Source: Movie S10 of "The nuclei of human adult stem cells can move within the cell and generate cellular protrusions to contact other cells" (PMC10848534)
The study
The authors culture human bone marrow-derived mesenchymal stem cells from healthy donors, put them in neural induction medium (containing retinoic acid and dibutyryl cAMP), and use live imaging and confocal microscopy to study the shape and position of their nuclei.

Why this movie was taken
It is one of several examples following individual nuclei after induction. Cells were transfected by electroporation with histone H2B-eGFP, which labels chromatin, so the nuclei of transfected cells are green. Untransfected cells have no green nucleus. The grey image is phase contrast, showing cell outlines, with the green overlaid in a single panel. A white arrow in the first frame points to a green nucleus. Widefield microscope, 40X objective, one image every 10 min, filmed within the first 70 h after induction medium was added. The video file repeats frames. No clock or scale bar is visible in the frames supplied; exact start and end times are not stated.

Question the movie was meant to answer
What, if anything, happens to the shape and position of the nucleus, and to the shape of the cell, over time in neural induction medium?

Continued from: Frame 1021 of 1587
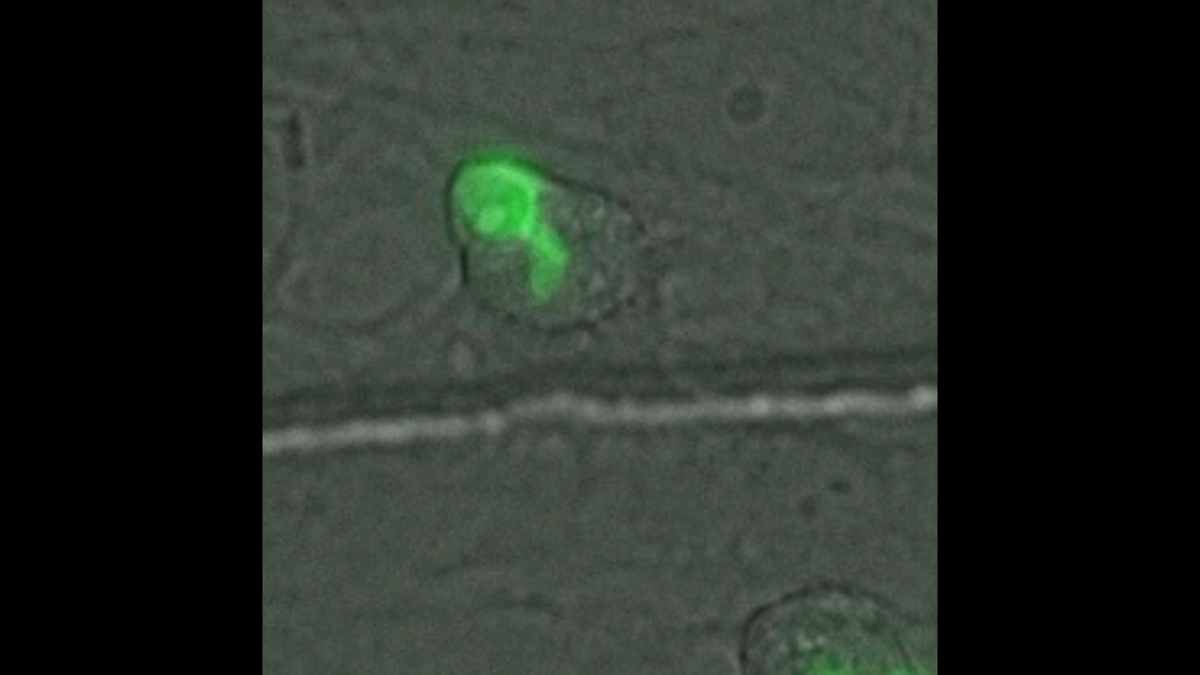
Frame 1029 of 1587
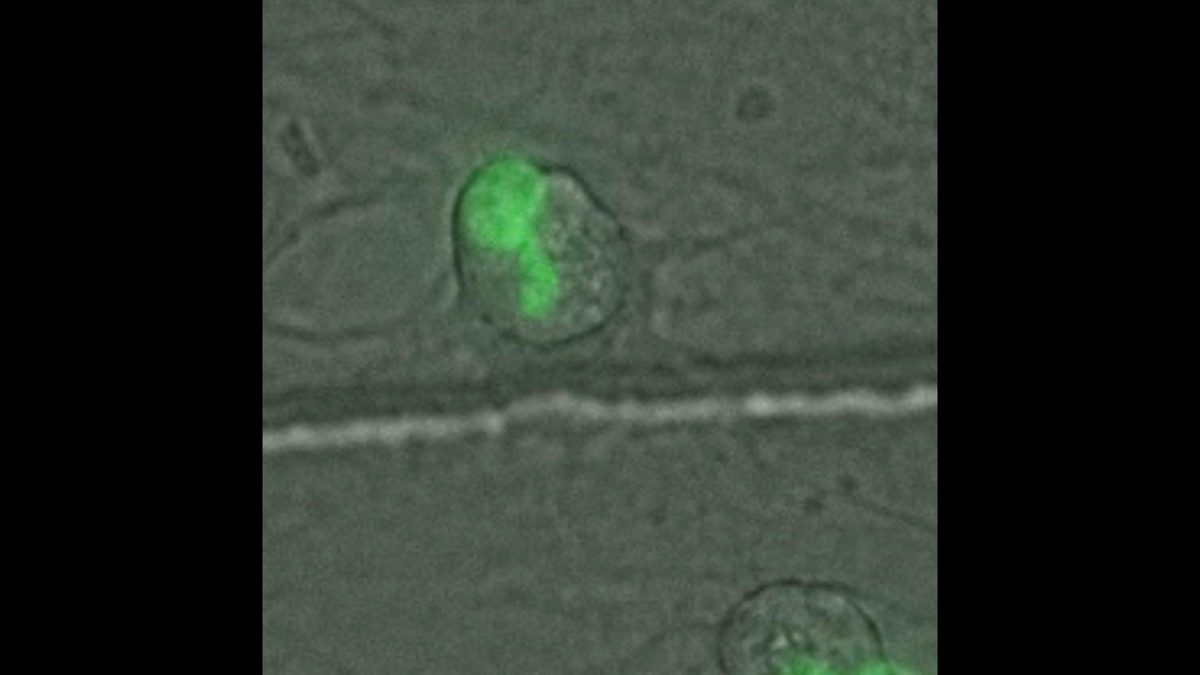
The nucleus keeps its two-lobed form while the cell pulls its cytoplasm back into a compact, smooth-edged body. The head, neck and tail all persist through another focus change, which supports a real constriction over a chance view of a folded nucleus. The H2B-labelled chromatin still bridges the lobes, so they have not separated. The tail now ends in a rounder knob and the whole nucleus turns by roughly 10–15 degrees, so perinuclear cytoskeleton or packed granules are probably still pressing on a pliable lamina, though focus affects lobe outlines.

The irregular, filament-fringed margin is replaced by a continuous contour, with a cytoplasmic shoulder beside the head. Cortical actomyosin tension could have rounded it within one imaging step, but the earlier fringe, which I read as renewed remodelling, may have been partly a focal-plane effect. The head's pale spot is also lost, leaving its identity unresolved.

The neighbour, still rounded, shifts sideways while the line stays put, suggesting it remains motile or loosely attached.

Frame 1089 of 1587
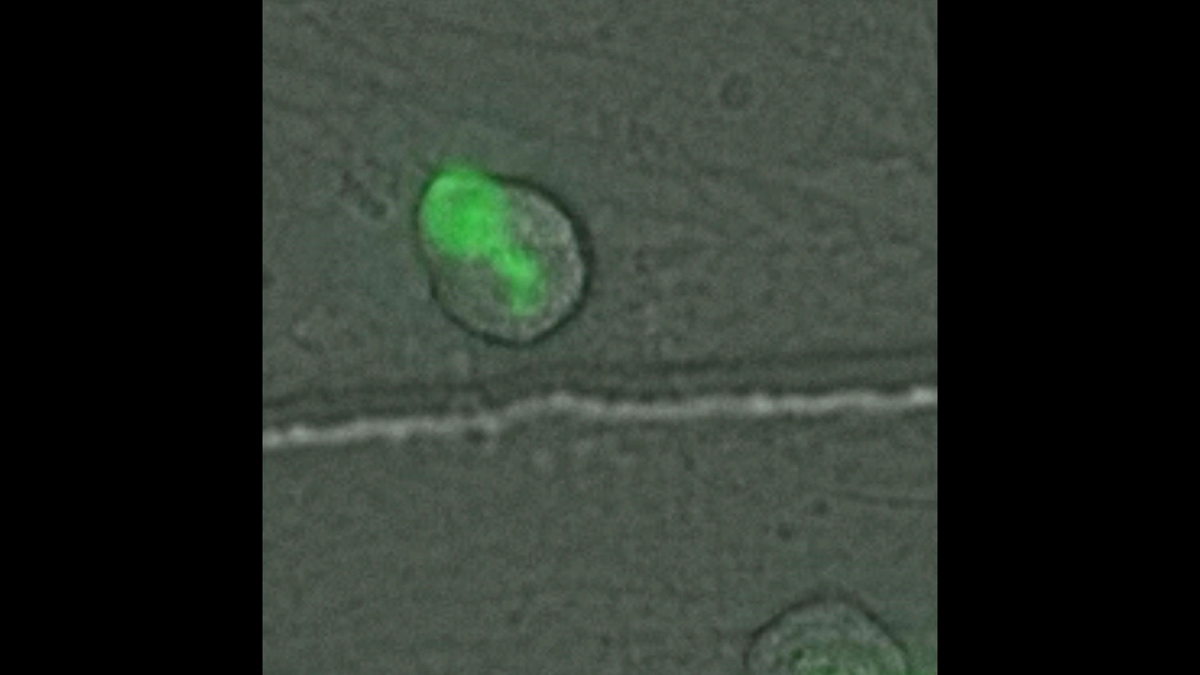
The two-lobed nucleus persists, but its tail swings back and forth while the rounded head stays at the same cell margin. The tail first moves one way, then the other and back, by roughly 30 degrees each time, before ending only 10–15 degrees from its starting angle. The neck therefore behaves like a flexible hinge, and perinuclear microtubule motors, actomyosin or shifting granules could be driving it; part of the swing may be tilt of the nucleus in depth. H2B-labelled chromatin bridges the lobes throughout, which argues against fragmentation.

The cell creeps by about a fifth of its diameter, with the nuclear head leading. Its body changes from angular, with fine filaments trailing briefly, to a compact ovoid. By the end the head bulges at the margin beside shallow dips in the cell outline, so cortical contraction may be pushing it outward.

The still-rounded neighbour moves the opposite way, ruling out stage drift. Its chromatin dims again, perhaps partly as it leaves focus or view.

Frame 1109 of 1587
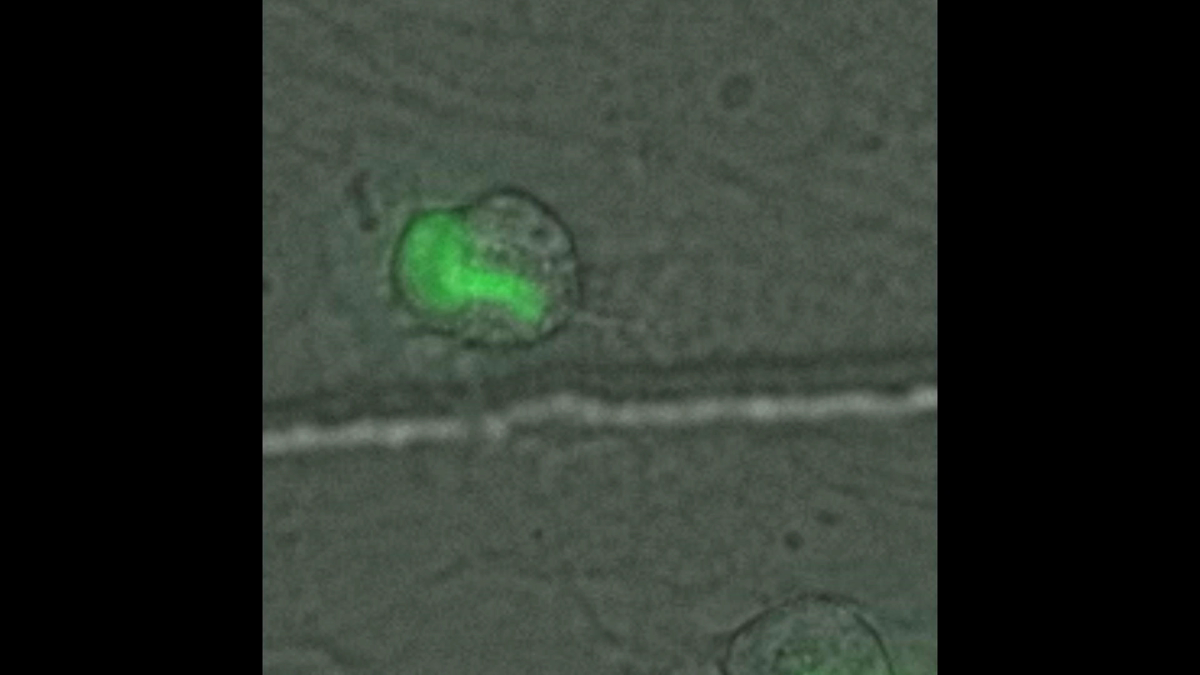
The bilobed nucleus now turns as a unit: the rounded head slides along the cell margin as the tail swings the same way, about 30–35 degrees in all. Most of the turn comes early and then slows. This goes beyond the hinge-like tail movement I described, so forces probably act on the whole nucleus, through microtubule motors or actomyosin flow. The head's bulge in the cell outline travels with it, as expected if the nucleus itself pushes the margin out, while the thread at the opposite pole keeps its place; rotation of the whole cell body is therefore less likely.

The tail extends into a more even, rod-like arm, and the head becomes narrower against the cortex. H2B-labelled chromatin stays continuous, with a brighter ridge near the junction that is probably a fold or overlapping layers, though focus changes affect its sharpness.

The granular cytoplasm ends as a dome beside the head, separated by a notch, suggesting uneven cortical tension. The fine thread, near where the tail points, is probably a retraction fibre. The neighbour stays rounded, its nucleus mostly out of view.

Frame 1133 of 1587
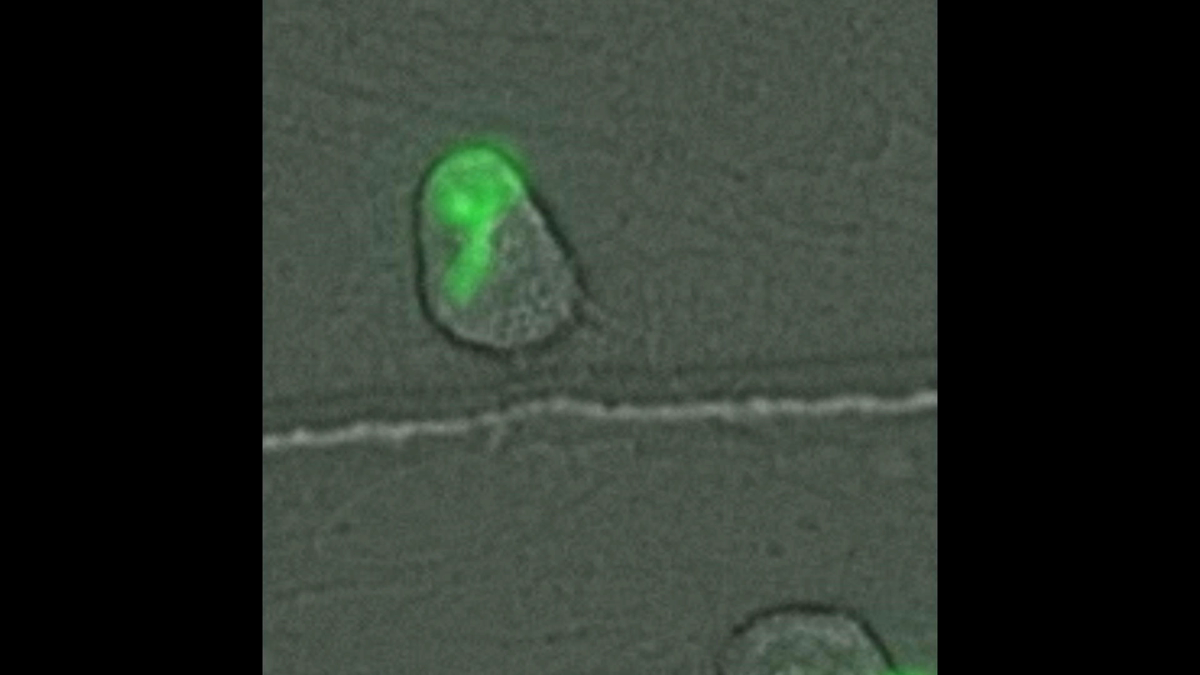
The nucleus sweeps round inside the cell while the cell's attachment keeps its place, and its head ends at one pole of an elongated, pear-shaped body. The nucleus first continues its turn by about 30 degrees, then reverses and sweeps back through about 100 in half an hour, with its largest turn (nearly 60 degrees) in the last 10-minute step. The head slides along the margin and the cell bulges wherever it lies, while the short point with its fine thread barely moves. A rolling cell body should carry that attachment round with it, so movement of the nucleus within the cell fits better, probably driven by microtubule motors or actomyosin flow. In a companion movie of the same system (Movie S5), a tailed nucleus also circles the cell while its threads stay put. The granular dome changes sides with the head, as it would if cytoplasm simply fills the space the nucleus leaves.

The notch beside the head disappears as the cell elongates, consistent with redistributed cortical tension. The neck narrows and the head rounds up, yet H2B-labelled chromatin still bridges the lobes, so the constriction survives a large reorientation. A bright spot in the head is probably a fold or thicker chromatin, though focus affects it. The neighbour stays rounded.

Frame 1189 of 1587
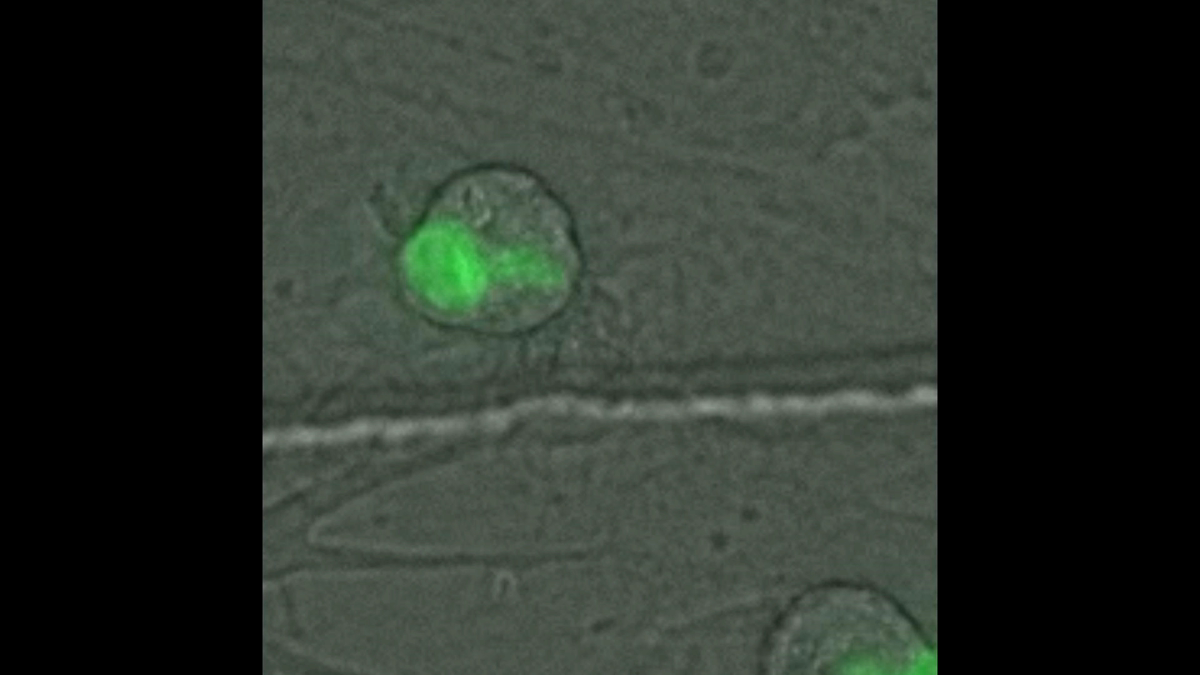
The nucleus reverses its turn and the pear-shaped cell rounds up again, so the elongation was transient. The tail first swings about 35 degrees one way. The head then slides along the margin the other way, taking the nucleus through roughly 120 degrees, about half of it in one fast midway burst.

The tail crosses the cell to the other flank of the granular cytoplasm, and by the end most granules lie on its original side again. The nucleus and cytoplasm therefore move relative to each other, probably through microtubule motors, actomyosin flow or tilting in depth. The cell's attachment stays on the same flank throughout this sweep, which again argues against rolling of the whole body. Beside it, a faint granular patch without H2B signal appears, with a rounded profile in one image; it could be thin cytoplasm spread at the attachment, or the start of a bleb. Cortical tension probably rounds the cell.

H2B-labelled chromatin still bridges the lobes. The tail becomes broader and dimmer, while a bright ridge near the neck suggests a fold, though focus contributes. The neighbour stays rounded as it shifts, and its chromatin brightens late, probably by moving into view.

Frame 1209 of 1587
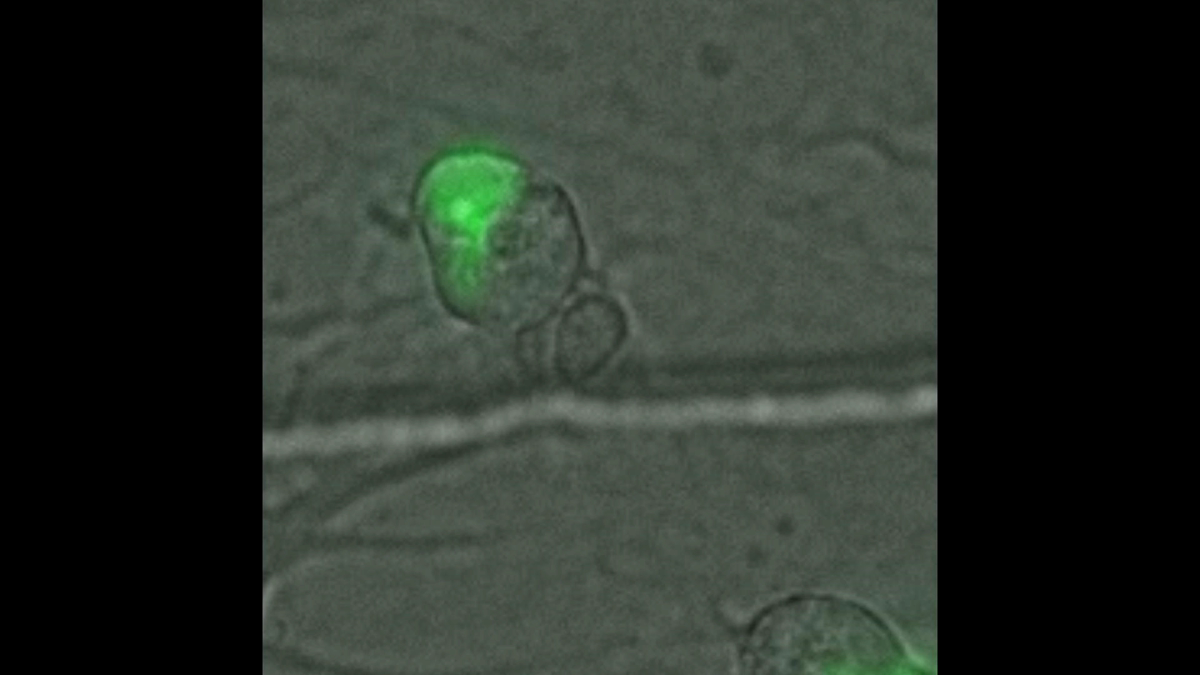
The nucleus turns and the cell contracts again, pushing the nuclear head out at one pole. The tail holds nearly still at first, then swings round by roughly 90 degrees, about 70 of them in the last 10-minute step. The head slides along the margin and the granules end beyond it, but the attachment and the bodies beside it stay on the same flank, so the nucleus is probably moving within the cell, with cytoplasm filling the space it leaves, and the cell body need not be rolling. Microtubule motors or actomyosin flow could drive this.

Beside the persistent attachment, the faint granular patch resolves into two rounded profiles without H2B signal, which then become sharp. They are probably blebs, where cortical pressure pushes out membrane, or shed cytoplasm; a focus shift exaggerates their sudden clarity. A notch reappears between the head and the granular dome.

H2B-labelled chromatin still bridges head and tail, and the bright ridge now appears as a compact spot, as a fold seen at a new angle would. Blebbing can precede apoptosis, but the chromatin has not fragmented. The neighbour remains rounded and shifts slightly.

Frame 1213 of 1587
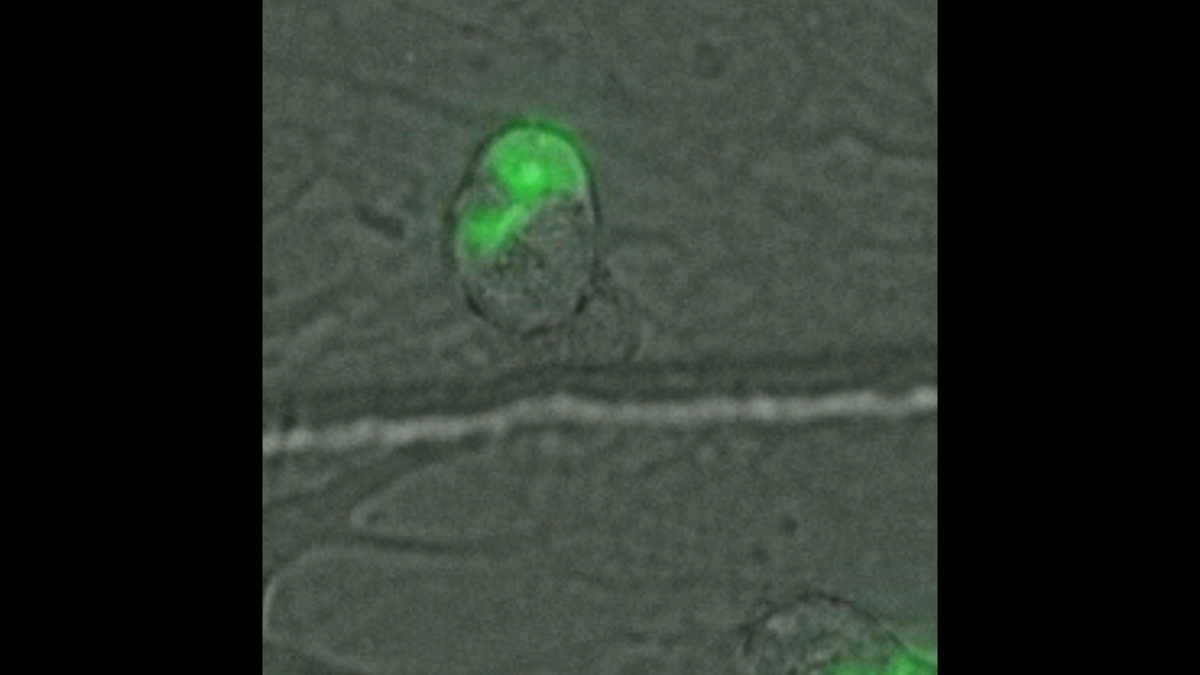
The nucleus turns again within a single 10-minute step, and the cell settles as a smooth ovoid with the nuclear head capping the pole away from its attachment. The nucleus rotates by roughly 35 degrees and its head slides along the margin, while the granular cytoplasm comes to fill the opposite pole. The bodies at the attachment hardly move, so the cell has probably reshaped around a moving nucleus and has not rolled. The notch between head and granular dome disappears, as in the earlier elongation, which suggests that cortical tension evens out quickly.

The neck is now more distinct: a pocket with little H2B signal indents the outer flank, and the tail becomes shorter and brighter. Cytoplasm may be pressing into the nucleus there, though rotation or focus could simply expose an existing cleft. H2B-labelled chromatin still bridges the lobes, and the bright spot stays in the head, consistent with a persistent fold or dense region.

The larger bleb-like profile remains as a faint outline; lost focus could explain its fading, so retraction is unproven. The neighbour and line barely move.

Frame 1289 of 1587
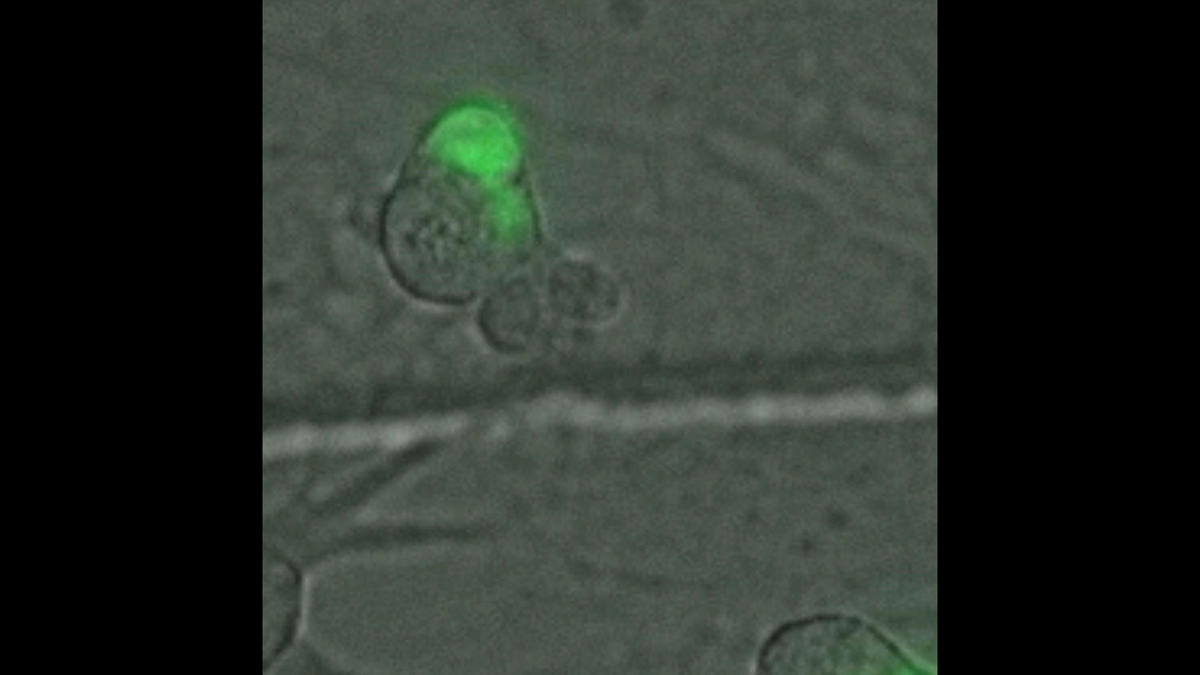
The nucleus swings about its head: the head stays near one pole, while the tail sweeps round it and back and the granular cytoplasm shifts to the other side. The tail first moves about 30 degrees one way, then sweeps about 80 the other as the long axis of the body tilts with it, and finally returns by more than 100 late in the interval. The body follows the nucleus in shape, alternating between ovoid and pear-shaped, and it creeps by roughly a third of its length, so cortical tension is probably still shifting. Because the bodies at the attachment stay on the same flank meanwhile, whole-cell rolling is unlikely to be the main cause.

The tail alternates between short and bright, and longer and dimmer, as expected if it tilts in depth. The neck becomes very thin early, yet H2B-labelled chromatin keeps bridging the lobes, without clear fragmentation.

The two bleb-like profiles stay near the old attachment while the body swings, and end as distinct, granular spheres without H2B signal. Their earlier fading was therefore probably focus; persistence favours stalled blebs or shed cytoplasm over short-lived blebs. The neighbour remains rounded, its nucleus mostly out of view.

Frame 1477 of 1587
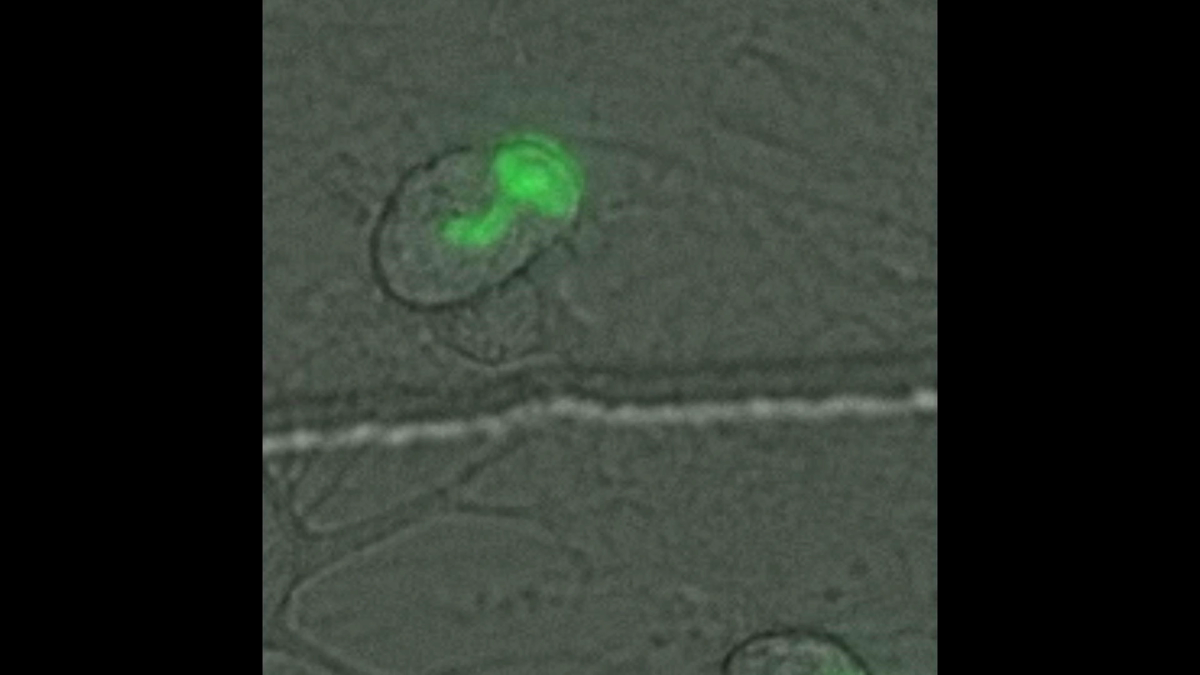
The cell settles into a more stable ovoid, with the nuclear head capping one pole, while the tail goes on swinging inside it. Early on, the body tilts as the tail sweeps roughly 90 degrees; the body axis then changes little, yet the tail returns by about 50 degrees and swings out again. Cell-body rolling cannot explain these later swings, so the neck again acts as a hinge, probably moved by microtubule motors, actomyosin or shifting granules. H2B-labelled chromatin still bridges the lobes, and the tail alternates between a compact knob and a long arm, ending as a slender hook; tilt and focus contribute.

The two spheres fade, and a broad, thin-edged granular lobe later appears in their place on the flank facing the line. This weakens my idea of stalled blebs or shed cytoplasm: they may have been resorbed or remodelled into a lamella-like protrusion, although an underlying unlabelled cell could also form that edge. The neighbour stays rounded and shifts, its nucleus mostly beyond the edge of the view.

